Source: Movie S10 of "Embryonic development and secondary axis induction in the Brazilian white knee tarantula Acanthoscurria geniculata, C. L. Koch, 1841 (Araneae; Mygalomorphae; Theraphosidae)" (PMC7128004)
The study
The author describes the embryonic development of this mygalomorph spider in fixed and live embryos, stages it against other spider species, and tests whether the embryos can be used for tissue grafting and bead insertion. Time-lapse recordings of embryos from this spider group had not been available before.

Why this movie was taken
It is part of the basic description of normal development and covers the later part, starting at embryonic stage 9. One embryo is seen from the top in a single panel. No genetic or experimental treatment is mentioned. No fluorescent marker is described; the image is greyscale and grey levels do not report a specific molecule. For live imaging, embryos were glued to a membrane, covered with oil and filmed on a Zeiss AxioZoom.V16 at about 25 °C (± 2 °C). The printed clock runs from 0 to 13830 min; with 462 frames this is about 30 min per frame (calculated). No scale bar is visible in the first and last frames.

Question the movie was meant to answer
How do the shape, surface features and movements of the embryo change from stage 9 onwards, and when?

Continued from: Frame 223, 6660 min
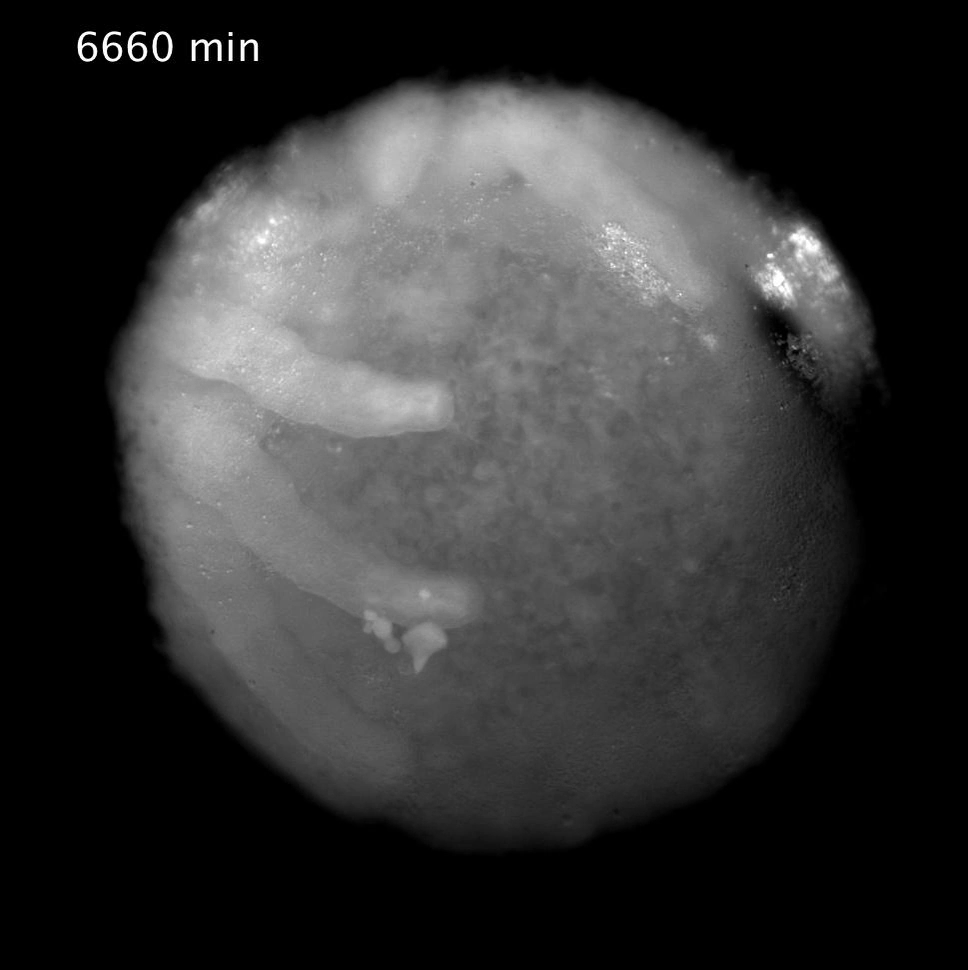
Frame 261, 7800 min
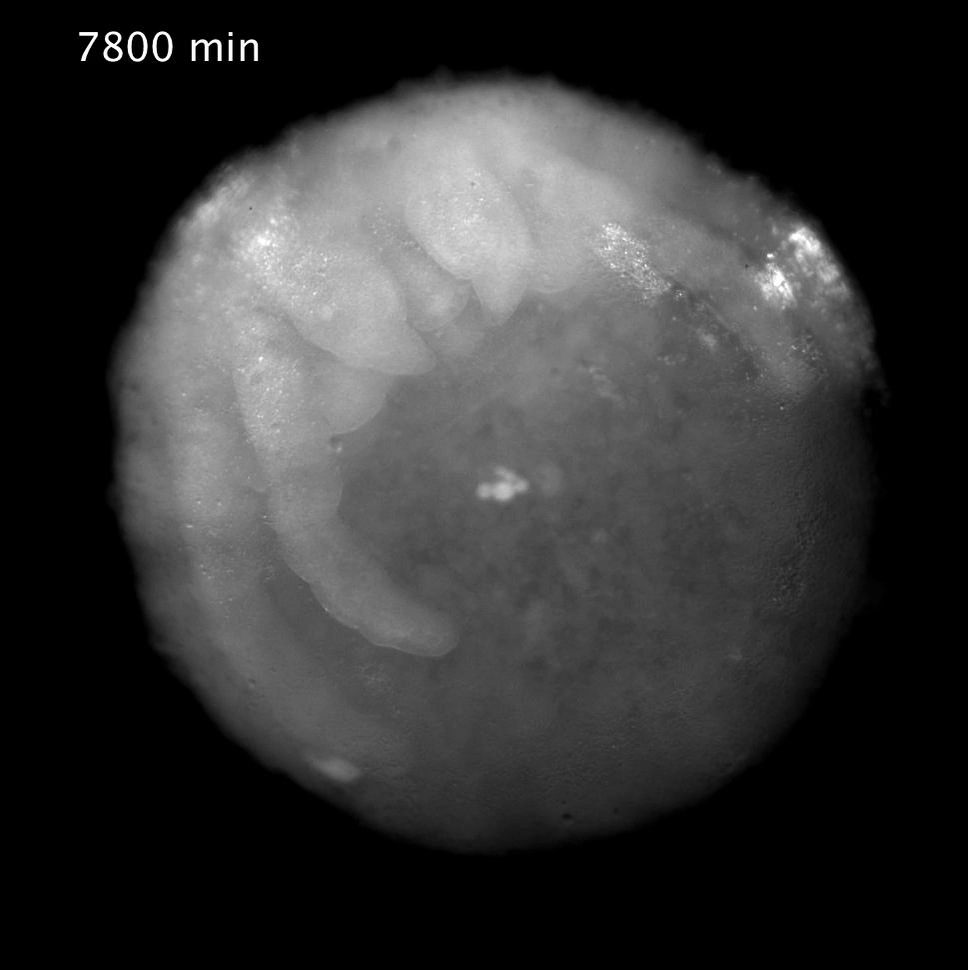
The embryo is bringing the front of its head into view, so its body axis can now be read. The stout outgrowth from my last note becomes one of a matched pair: its partner emerges beside the first limb by about 7050 min, and both have broad bases and pointed tips. They are almost certainly chelicerae, the points probably future fangs. The small rounded lobe between them is probably the labrum, which marks the midline. The first limb, next in series, is probably a pedipalp; the rounded lobe beside its base could be its endite.

Limbs therefore flank the head on both sides with yolk between them, which makes inversion more likely. Their facing tips part by roughly half again, mostly before 7410 min, then slow. Both chelicerae also advance together over the yolk, so the body is tipping as well.

The bright material is loose: between about 6810 and 6870 min a group of bead-like pieces leaves the second limb and, almost certainly the same beads, gathers over the middle of the yolk. There it stays as the first limb sweeps past, while one lump keeps travelling with the second limb. Such fast movement without the limb suggests droplets or debris free under the coverings, not tissue.

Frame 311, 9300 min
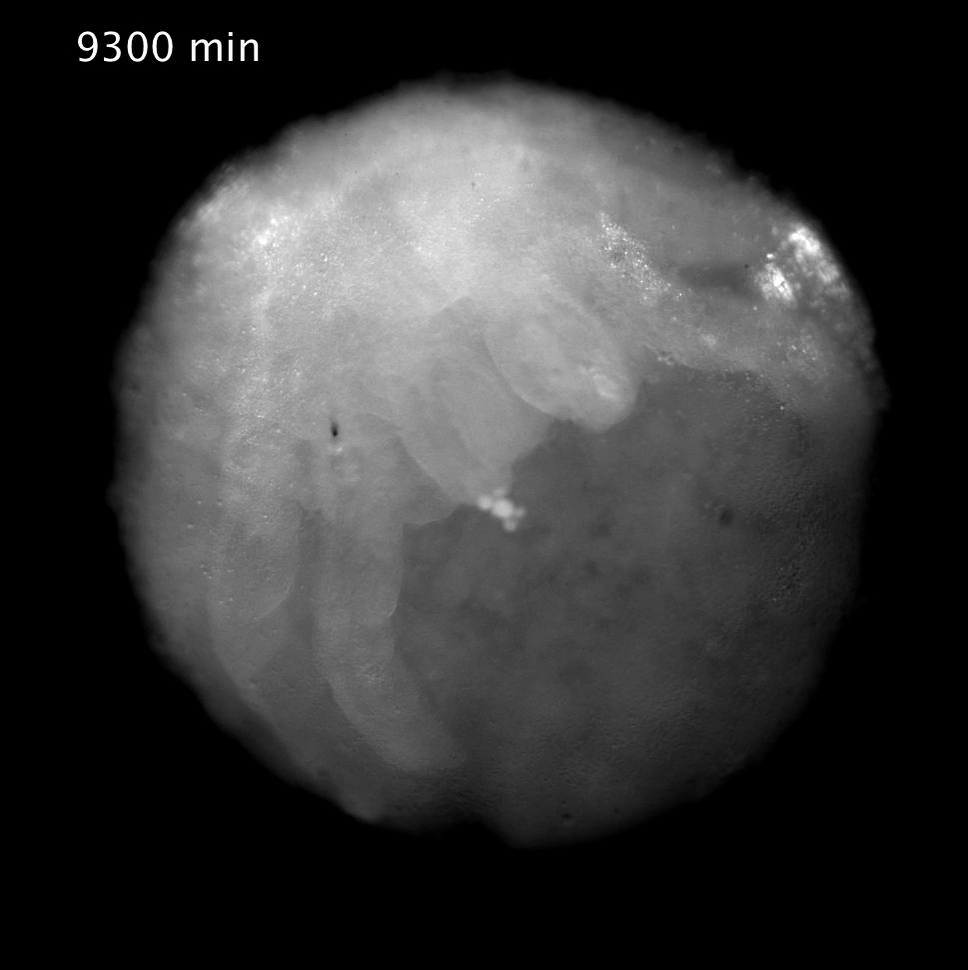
The embryo is swinging its head forward over the yolk and making its egg teeth. A dark point appears at the base of each pedipalp, very faint by about 7950 to 8070 min and crisp on both sides by about 8400 min. They move with the limb bases, unlike drifting specks. In another spider, egg teeth arise laterally on the most proximal pedipalp segment (PMC3141654), so these are almost certainly egg teeth. The gradual darkening probably reflects local hardening of cuticle.

Both chelicerae advance, fastest from about 8310 to 8790 min and then slowing, while a broad, smooth expanse of head follows into view behind them. The gap between them closes until their facing sides overlap, covering the probable labrum. Their pointed tips also pass out of view and blunt ends remain, so the presumed fangs are probably now turned beneath. Tipping explains the shared advance, but the narrowing gap suggests that the appendages also converge, although perspective could contribute.

The pedipalp straightens as its base and tip move downward, with little clear growth. Tissue on the opposite side also advances, and yolk still lies between the two sides, compatible with inversion but not closure. After about 9100 min the far egg tooth dims as it passes under surface speckles.

The surface knot stays put until the nearer chelicera reaches it at about 9060 min, then shifts, supporting loose material.

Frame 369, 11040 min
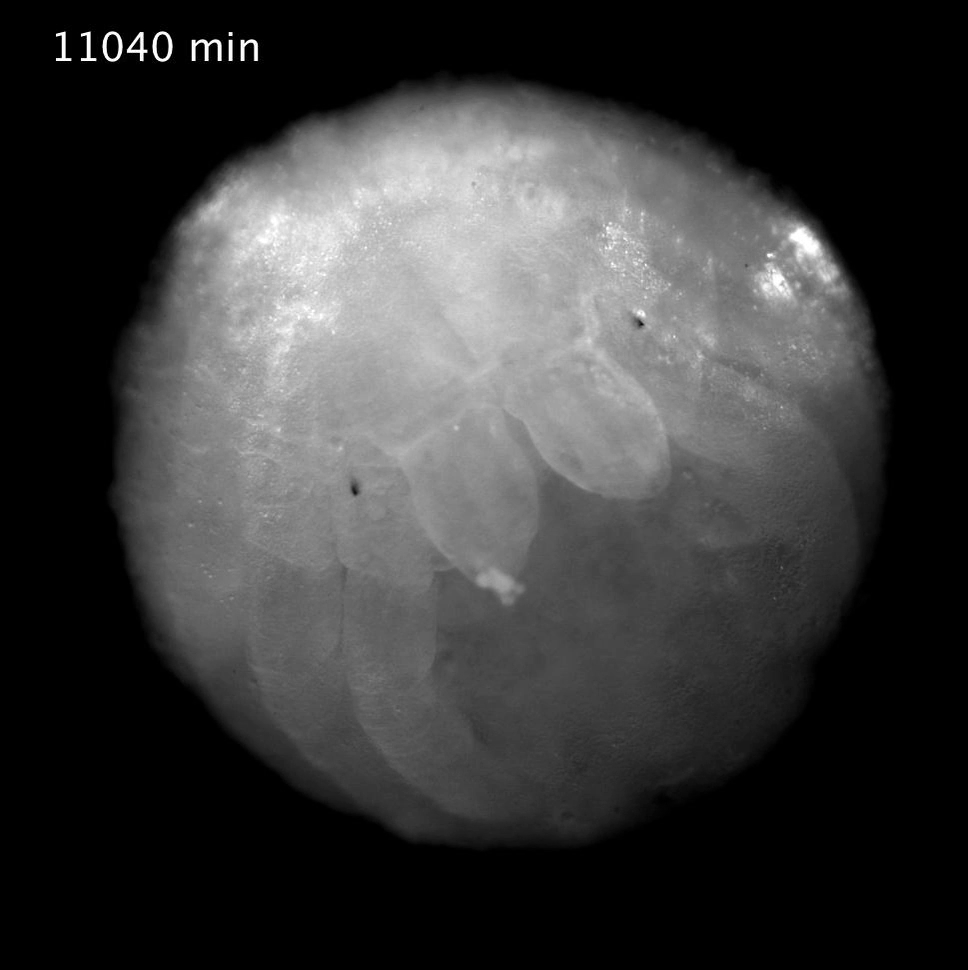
The embryo is sharpening its head and limb bases into separate parts. The left egg tooth stays crisp on the pedipalp base; its partner, dimmed since about 9100 min under surface speckles, is sharp again by about 10740 min, so the change on that side is one of view and not of new hardening. In another spider the egg membranes rupture first around the pedipalps, probably under pressure from these teeth (PMC3141654), although this movie cannot test that function.

The chelicerae become plump ovals, with a bright fold now marking them off from the head and a faint furrow near its midline. The forward tipping continues until about 10770 min, carrying egg teeth and chelicerae together, and then nearly stops. Transverse borders across the left limbs now look like real joints, not just scalloped edges.

On the far side, limbs come into view over the yolk as the left pedipalp edges inward. The exposed yolk narrows, which could be early ventral closure, though tipping also contributes. The notch in the lower outline fills in, so it need not mark a division of the body. The cluster is carried along at the left chelicera's tip.

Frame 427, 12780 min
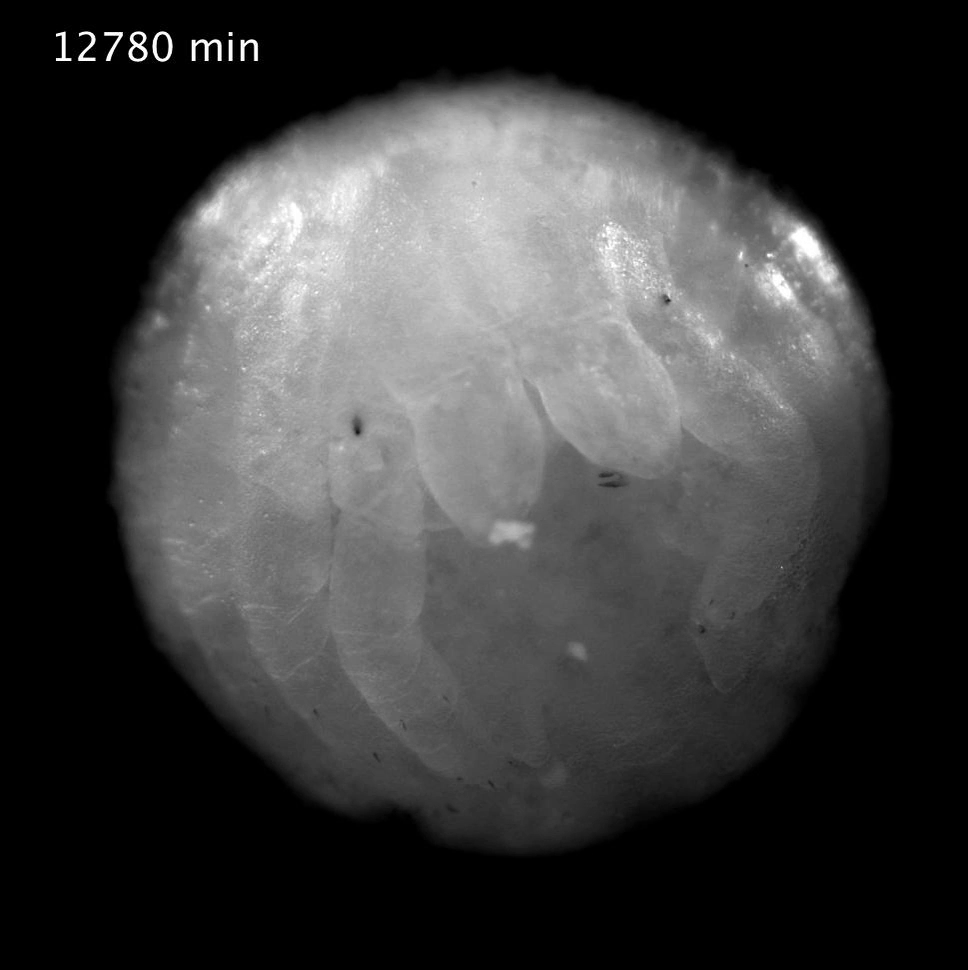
The embryo is hardening its claws and starting to shift about inside its coverings, signs of approaching hatching. Two short parallel dark marks emerge at the right chelicera's tip, faint by about 11800 min and crisp by about 12030 min; a single dark streak appears at the inner tip of the left chelicera by about 12100 min. Small dark points dot the far ends of the limbs from about 12150 min and sharpen afterwards. The limb marks are probably claws. The marks at both chelicerae could be fang tips or teeth, or claws of a limb lying beneath. Darkening probably reflects local sclerotization, as inferred for the egg teeth.

The chelicerae and both egg teeth barely move until about 11910 min, then draw back together until about 12500 min, the left egg tooth by about a tenth of the egg's diameter, and partly return by 12780 min. The egg outline mostly stays put. This back-and-forth after a long pause suggests early muscle activity, though a slow rocking of the body by other means cannot be excluded at this sampling.

The right limbs swing into full view over the yolk, ending in a narrowed tip, and fine folds line the left limb joints. Yolk remains exposed between the two sides, so ventral closure is unconfirmed. The notch in the lower outline returns, so it probably varies with body posture.

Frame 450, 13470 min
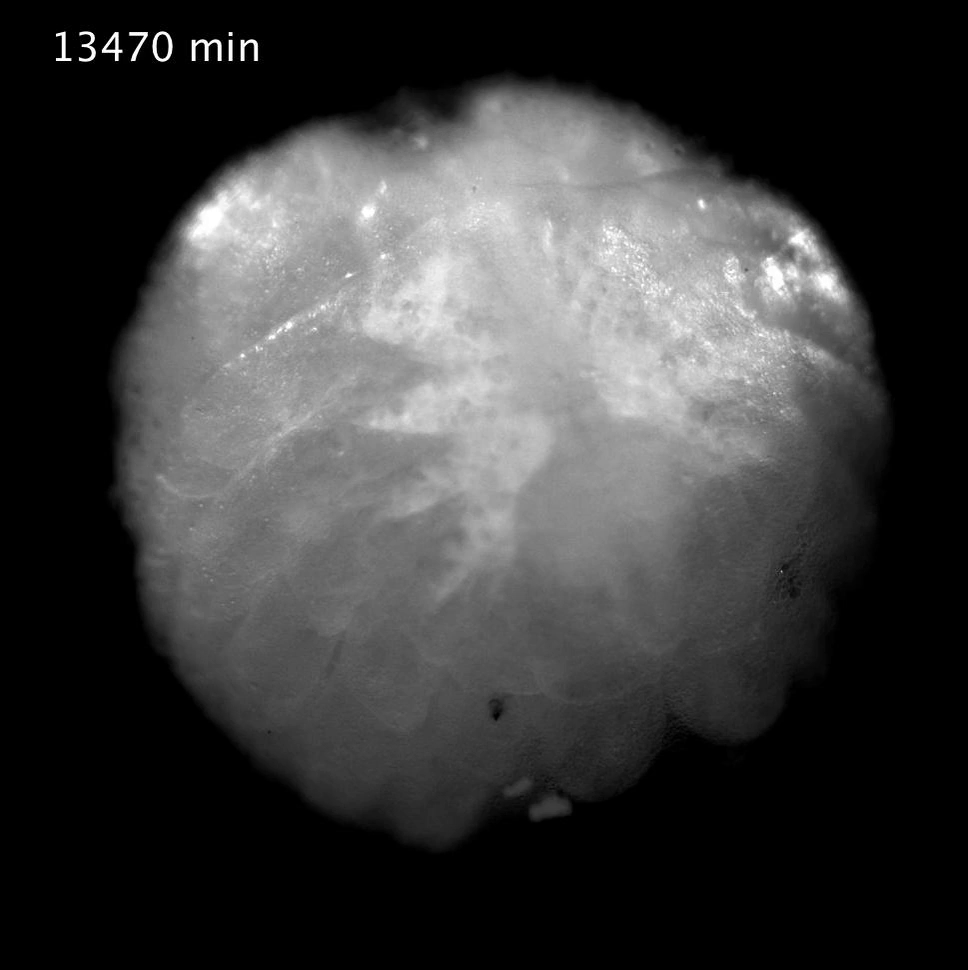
The embryo is rolling its head well forward and pressing against its coverings, probably on the verge of hatching. The left egg tooth travels about 40% of the egg's diameter in 11.5 hours, and the roll speeds up: about 2% of the diameter per hour in the first two hours, near 6% in the last hour. The chelicerae move with it, hiding the yolk between the limb rows, so ventral closure can no longer be judged. Another embryo in the same study also turned inside its egg shortly before hatching, a movement that might press the egg teeth against the membrane. Growing muscle action could explain the acceleration, but body reshaping is not excluded.

The dorsal side of the prosoma now rolls into view. Bright, lobed fingers radiate toward the limb bases around a smoother head region; they are probably yolk-filled midgut branches, with the developing brain screening yolk in front.

By 13470 min, the outline hugs the bulging appendages and dips at the upper edge, while a taut line crosses the left side. The covering is probably drawn tight, perhaps after losing fluid. Speckled surface patches persist, so it remains at least partly in place, with no definite tear.

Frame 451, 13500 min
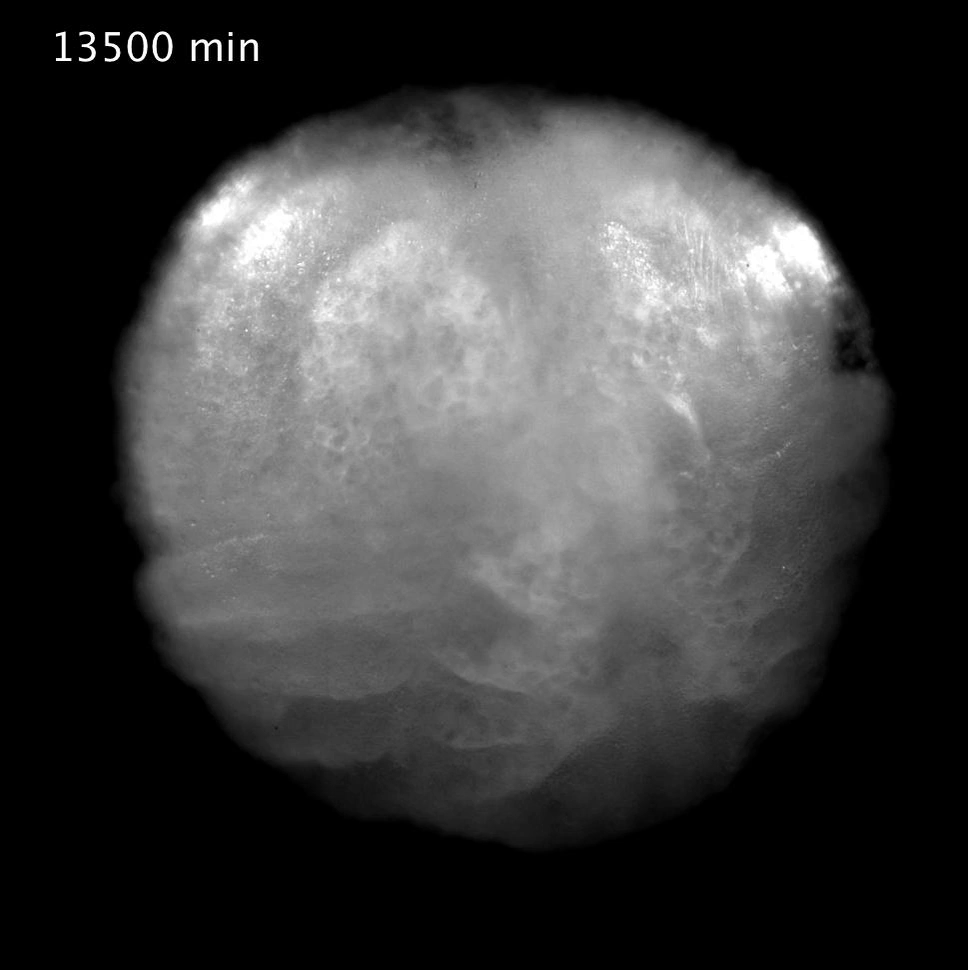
The embryo has probably begun hatching, or made a strong movement leading to it. In 30 minutes its body changes position more than in many hours of the earlier slow roll. The egg tooth, chelicerae and radiating midgut lobes leave their former places, and two broad, honeycombed yolk-rich areas now flank a smoother midline strip. This is probably the dorsal opisthosoma rolling into view, with the heart perhaps under that strip. The egg outline and the speckled patch on the far side barely shift, so displacement of the whole egg is unlikely.

The speed favours muscle contraction or sudden release of a constrained body over growth. The taut line has gone, the upper dip has filled and the limb bulges have smoothed, as if tension had eased. Overlapping bands and wavy edges lie across the lower side, and fine parallel lines appear on the upper right. They could be wrinkled, loosened covering, although the bands may include folded legs. I see no definite tear, so emergence itself remains unconfirmed.

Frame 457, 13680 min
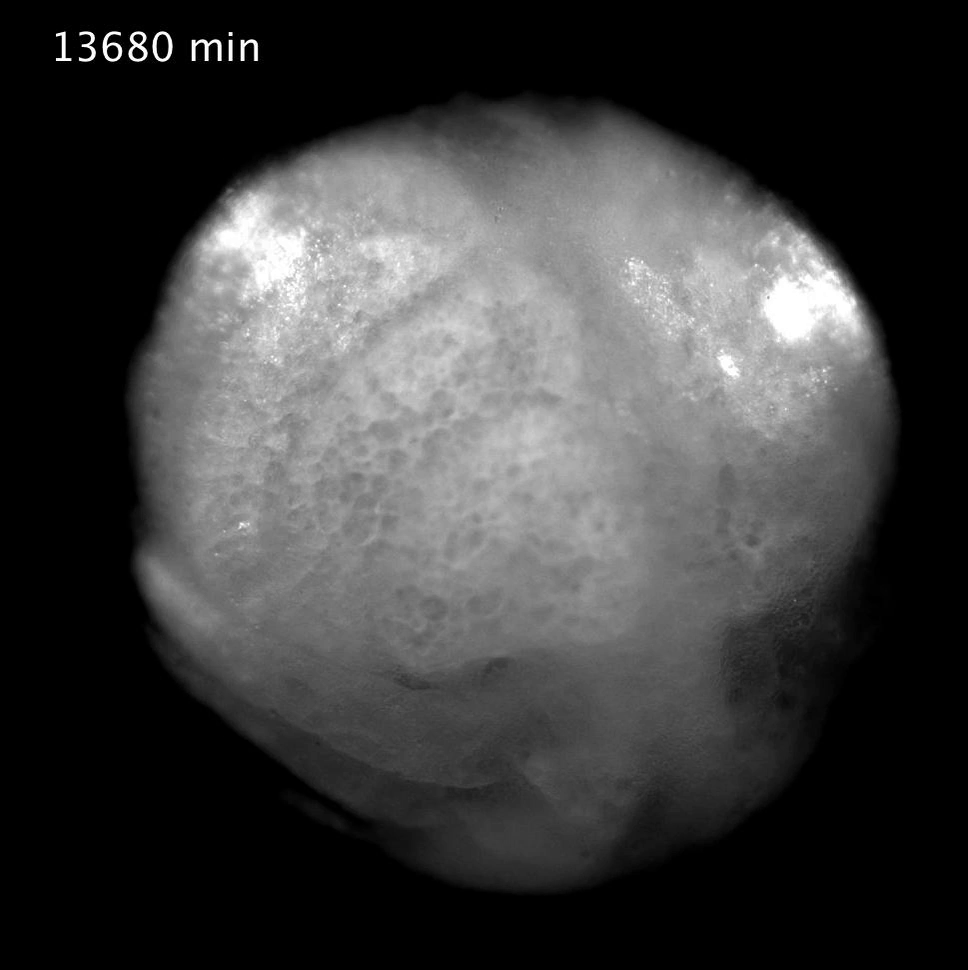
The body makes one more abrupt shift in posture, pauses, and then begins to move and lengthen slightly, probably working loose from its coverings. Within the first 30 minutes the honeycombed yolk areas enlarge and move toward the centre, and the overlapping bands below resolve into a smoother, darker zone. Movement is then slow until about 13620 min, so this is a burst and a pause rather than steady rolling.

From 13650 min the lower end advances while the upper edge follows by less than half as much, so the egg becomes about 3% longer and loses its round outline. The yolk compartments and the speckled patch on the far side travel downward with it at similar rates, so much of this is the whole egg being displaced, covering included. The lower left side straightens, and by 13680 min a thin strip lies just outside it. This is probably slack or separating covering, although a leg edge could look similar. Muscle contraction pushing body fluid toward one end would fit the lengthening, but no contraction is visible.

The yolk compartments become crisper and extend downward, probably yolk-filled midgut pressed under the dorsal opisthosoma wall; better focus may contribute. The far patch still moves with the body, which suggests that the covering still grips it there.

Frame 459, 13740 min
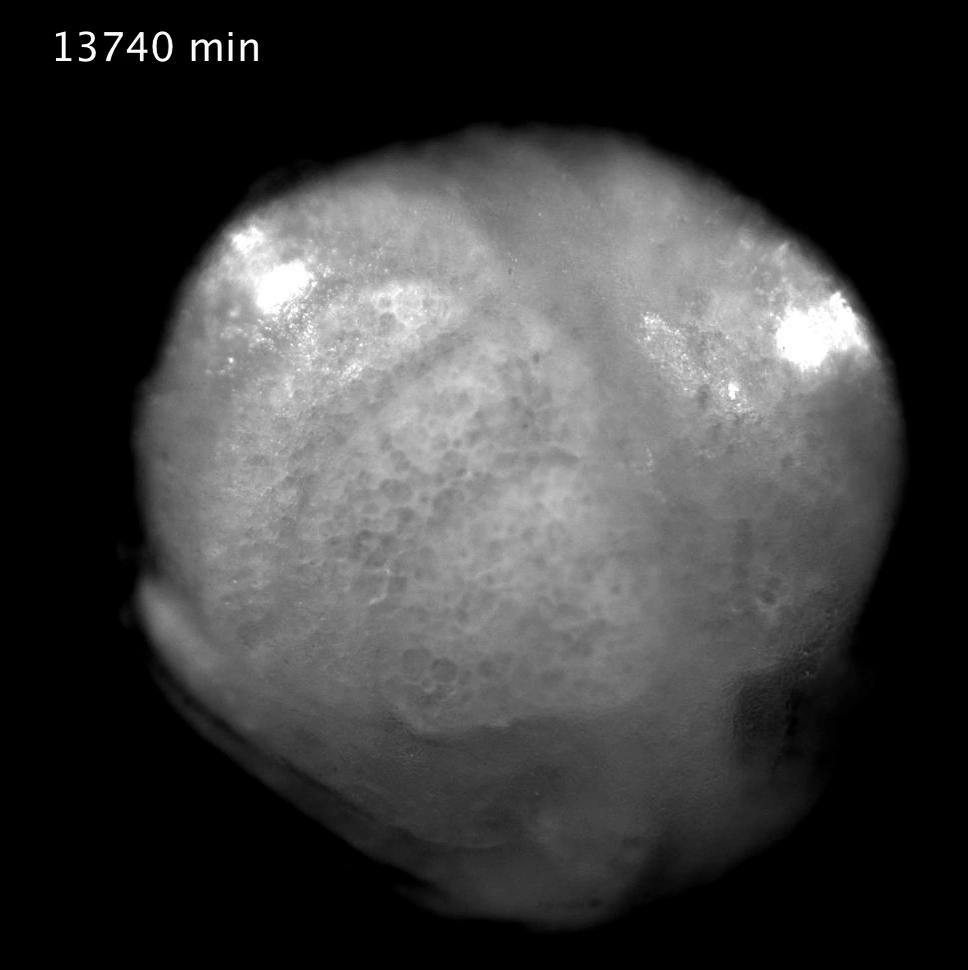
The embryo is probably pushing farther through its coverings, in a slide that continues across this whole hour. The yolk compartments, the midline strip and the dark hollow beside the lower flank all travel downward at a similar rate across both 30-minute steps, slightly faster in the second. The upper and lower edges of the outline each shift only about half to two thirds as far. The dorsal surface is therefore moving relative to the outline, as if the body slid or rolled beneath its covering, while the whole egg also shifts; its length hardly changes. An indentation deepens on the right flank, giving a pear-like outline. Body-wall muscles squeezing fluid toward the free end would explain this, although gradual slippage from a tight covering could look similar.

Faint filmy material now lies just outside the upper-left and left margins, and layered edges persist along the lower left. These are probably covering left behind as the body withdraws, but no tear is visible.

The speckles near the midline strip move almost as far as the yolk, but the bright patch on the far side lags by about a third. The covering may therefore be slipping unevenly, held more firmly on that side; changing illumination of the patch could add to the difference.

